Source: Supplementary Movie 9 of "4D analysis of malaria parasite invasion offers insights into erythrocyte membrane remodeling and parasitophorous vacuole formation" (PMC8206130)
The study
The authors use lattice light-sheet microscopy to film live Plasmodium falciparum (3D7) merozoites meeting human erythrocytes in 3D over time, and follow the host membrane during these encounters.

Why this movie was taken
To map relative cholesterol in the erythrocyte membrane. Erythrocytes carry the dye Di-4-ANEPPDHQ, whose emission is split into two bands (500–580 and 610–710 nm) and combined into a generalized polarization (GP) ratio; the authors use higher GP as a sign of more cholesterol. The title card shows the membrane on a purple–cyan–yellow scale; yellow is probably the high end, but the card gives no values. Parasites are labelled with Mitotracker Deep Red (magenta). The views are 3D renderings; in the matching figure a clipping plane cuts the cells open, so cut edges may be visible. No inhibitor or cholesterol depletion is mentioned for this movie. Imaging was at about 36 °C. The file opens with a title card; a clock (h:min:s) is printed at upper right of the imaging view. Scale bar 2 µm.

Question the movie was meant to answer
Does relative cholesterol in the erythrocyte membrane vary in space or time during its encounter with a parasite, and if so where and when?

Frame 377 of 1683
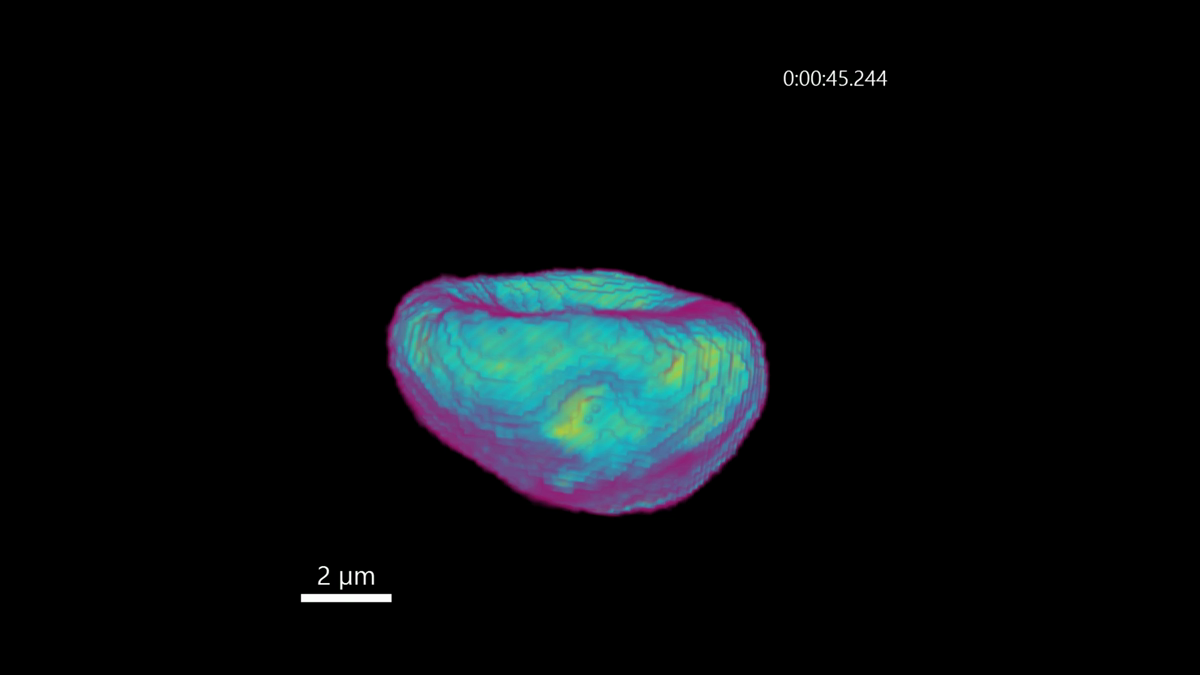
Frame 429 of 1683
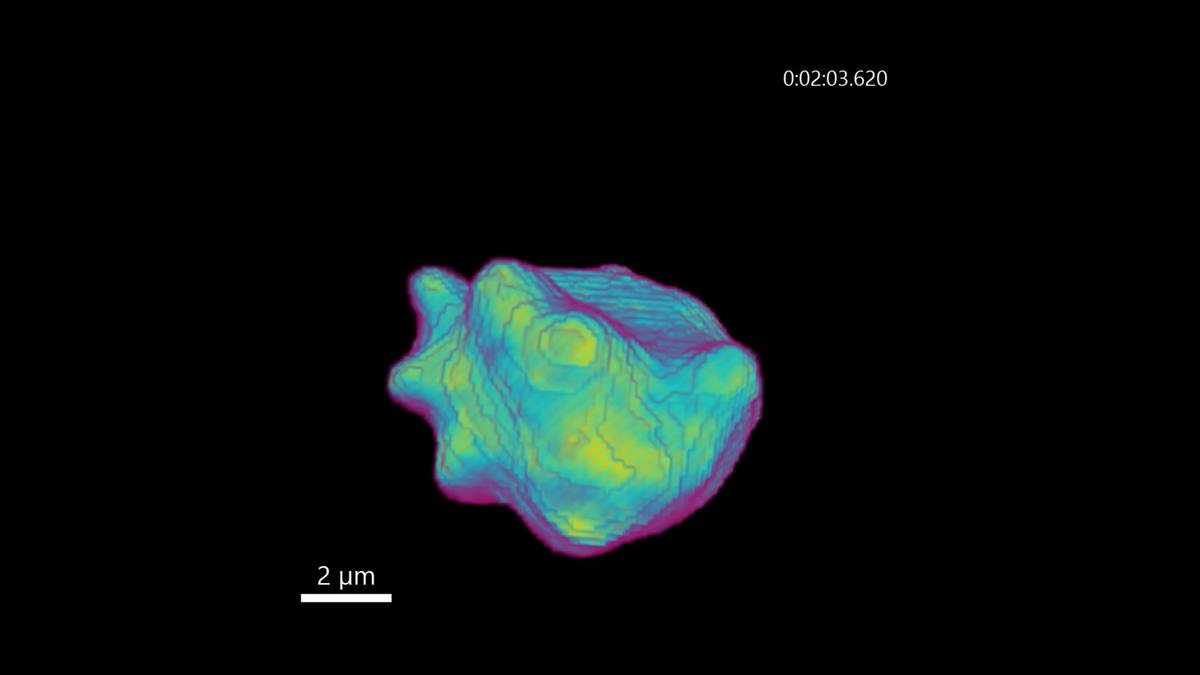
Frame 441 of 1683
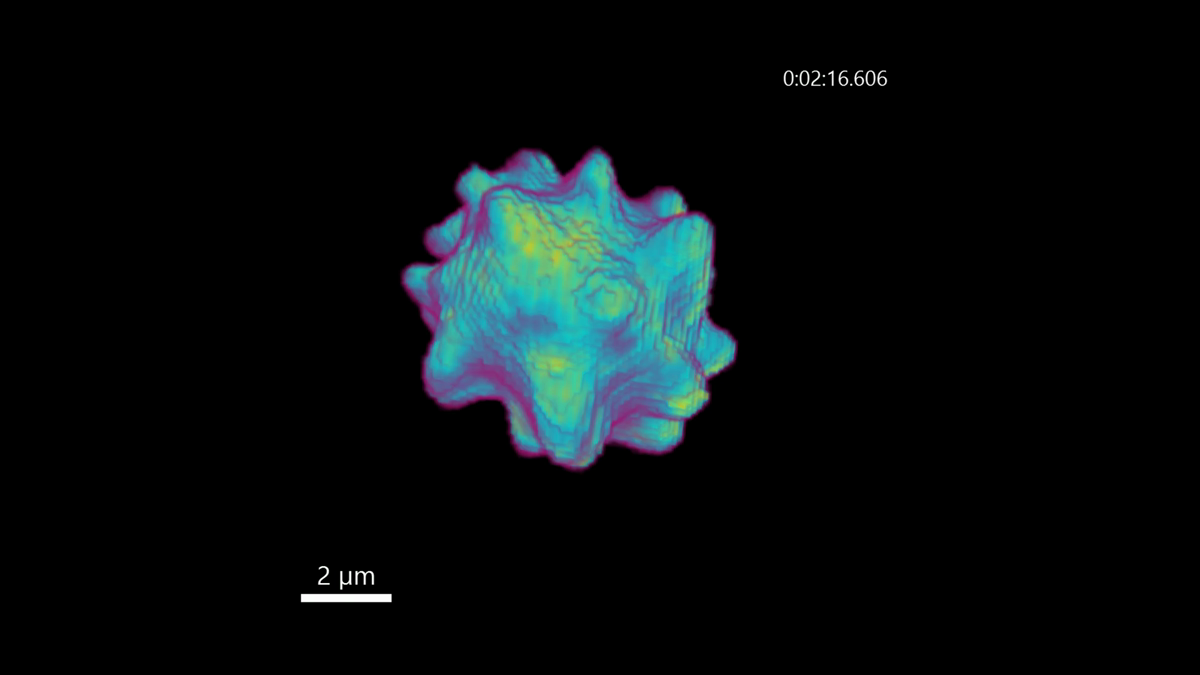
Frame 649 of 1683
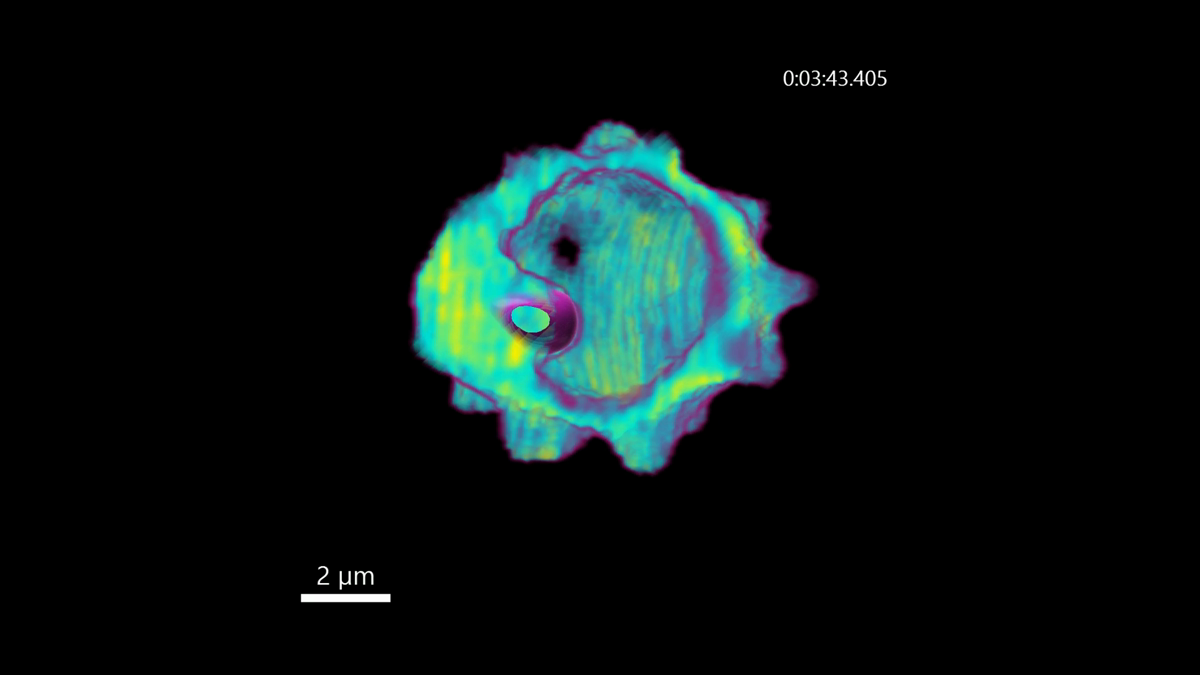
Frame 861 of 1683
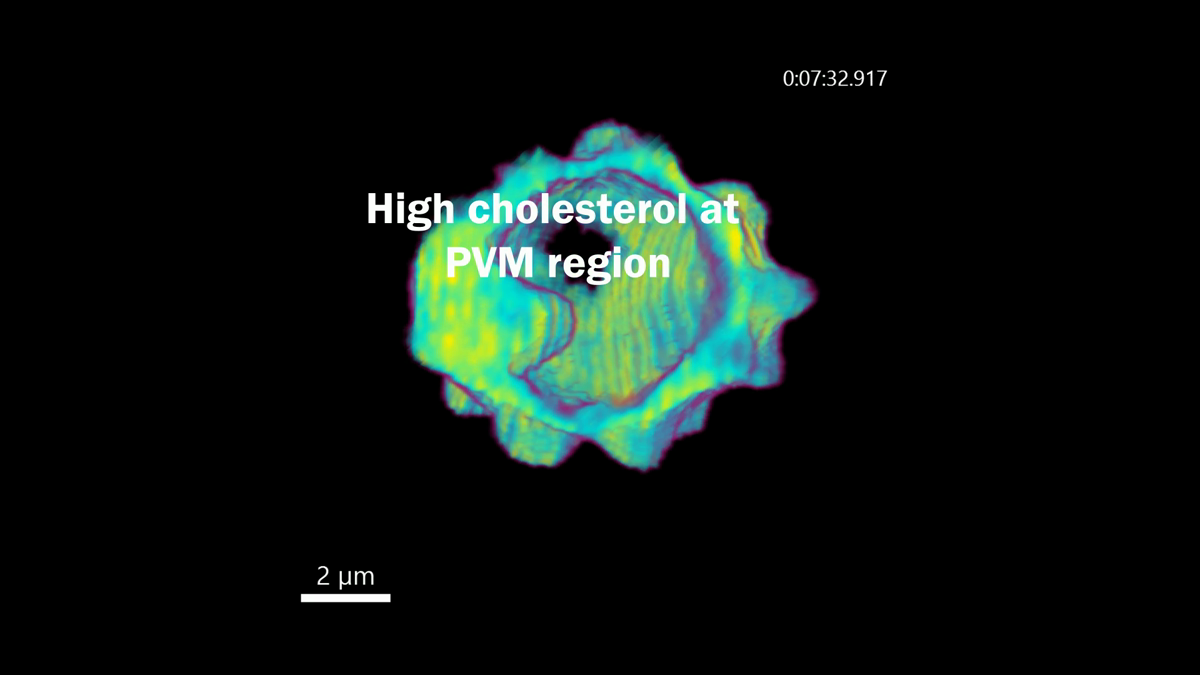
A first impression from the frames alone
Ordered host membrane lies on one side of each parasite instead of encircling it. In the first host (0:42) high GP forms a crescent on one side of the hollow. In the dimpled host the cup's strongest GP stays on the outer, cell-edge side from 3:18 to 6:01, with its inner side weaker. In the neighbour at 2:41 and 3:18 the domain covers only one end of the traced parasite outline, leaving the other end at background. A tight junction or a uniformly enriched vacuole should give a ring or shell. A polar cap could mark one-sided rhoptry discharge, the late-closing rear of the vacuole, or a place where vacuole and plasma membrane are too close to separate. The asymmetry is seen; the causes are inference. Slicing could also favour one side.

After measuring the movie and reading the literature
One-sided bright membrane: slicing and patchiness mostly suffice
The membrane dye looks brighter on one side of two of three invading malaria parasites, but one of those is no brighter than ordinary patches on the same cell, the third parasite is only partly uncovered by the virtual cut, and the one persistent case has an untested cause.

Tests that would decide the cause could not be run: there is no unclipped GP volume, no raw channel pair, and no apical or vacuole marker. What follows separates what is seen from what is inferred.

The claim is that ordered host membrane lies on one side of each merozoite. I converted displayed colours to positions on the movie's colour bar. One-sided brightness is seen in 2 of 3 parasites.

In the first erythrocyte at 0:42 the hollow is bright at lower left (0.83) and duller opposite. But a patch elsewhere on that cell is as bright (0.81-0.82), similar ones precede contact, and the bright site soon lies among shifting patches. This surface is not clipped, so slicing does not explain it; patchiness may.

In the dimpled host the cell-edge arm of the cup averages 0.86 and the inner arm 0.49, in 22 of 22 time points from one parasite, in a nearly constant direction; the contrast shrinks at the last point. This is the one persistent case.

The neighbour fails. Its parasite outline is drawn on top of the scene and the cut has opened only one end; the supposedly background end lies beneath uncut host surface.

A control exists in the dimpled host itself. Before its parasite enters, jagged bright crescents appear on ordinary membrane and jump from one rim to the other between frames 1207 and 1249. Later its cut rim, about 4 um from the parasite, reaches 0.65-0.84. Cut membrane therefore looks more ordered, probably because a low-GP skin is removed. The data were not deconvolved and came from two registered cameras.

Against my reading: cutting cannot explain why two arms of one cut cup differ, and the outer arm exceeds the distant rim by 0.08-0.28 in 7 of 8 time points. I infer overlap of vacuole and plasma membrane within the blur, at about 50%; misregistration, dye leakage and real composition remain open. A cap fixed to the parasite is disfavoured, not excluded: the paper reports parasites twisting after sealing, though twisting was not measured here, while the bright direction stays put.

The paper plots mean GP only. Its Fig. 5a shows arcs early and near rings later, one with a thicker side, which is mixed evidence. Published work describes protein domains in the established vacuole and an inward cholesterol gradient, not polarity at entry. None of the four other movies opened carries GP. The finding, stated for each parasite, is not supported; a real host-side asymmetry in one cup keeps a small chance.

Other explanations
For the dimpled host, besides geometry (50%):

A. Real cap fixed to a parasite pole (apical rhoptry discharge or rear seal): about 10%. For: outer above inner in 22/22 time points. Against: the paper reports parasites twisting inside the sealed vacuole, while the bright direction stays near 46 deg; RON3 outlines the vacuole by eye. Not excluded: the vacuole may stay still round a turning parasite, and twisting was not measured in this cell.

B. Real compositional difference fixed to the host side (for example the sealed entry point): about 10%. For: fixed direction, arm higher than the distant cut rim. Against: one clipped cup, no marker.

C. Camera misregistration or light-sheet direction: about 20%. For: two-camera ratio, channels visibly offset before alignment. Against: bright sides differ between cells (lower left, upper right, mixed in the neighbour), but views are differently rotated, so not excluded.

D. MitoTracker Deep Red leakage lowering GP at the inner wall: about 10%. For: asymmetric dye, emission in the red band. Against: it should wander if the parasite twists.

For the first host: chance patchiness 60%; genuine enrichment at the contact site sampled unevenly, 30%; registration, 10%.

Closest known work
Nearest opened paper: PMC8206130 (the source), same data, mean vacuole enrichment without an angular map; what would be left as new is only the direction of the bright arm in one dimpled host.
PMC4058088 (opened): same dye by fluorescence lifetime in established infections; cholesterol falls inward from host membrane to vacuole to parasite, and the newly formed ring-stage vacuole resembles host membrane; no live entry, no cap.
PMC7393353 (opened): micrometre-sized domains in the established vacuole (EXP2 patches against PfNCR1 contact zones); lateral unevenness, but later and of proteins.
PMC13112443 (opened): questions what di-4-ANEPPDHQ reports.
Search listing only, not opened: PMC5802044 (two dyes probe different properties), PMC10340547 (RON3 discharge), PMC7723409 (SUB2 and sealing).

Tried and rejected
Automatic centring in the dimpled host failed at frames 1321-1381 and mis-centred 1405 and 1540; replaced by a constrained lumen search. Ring measurements in Movies 2 and 8 gave wandering centres and were discarded. Some right-rim maxima in a check (x about 628-640) are caption text or uncut surface and were not used. The first host after 2:24 shows no readable polarity, because the whole cut mass on that side is bright. Fig. 5a could not be read by script and was judged by eye. Cutting as the sole cause was considered and rejected for two of three parasites.

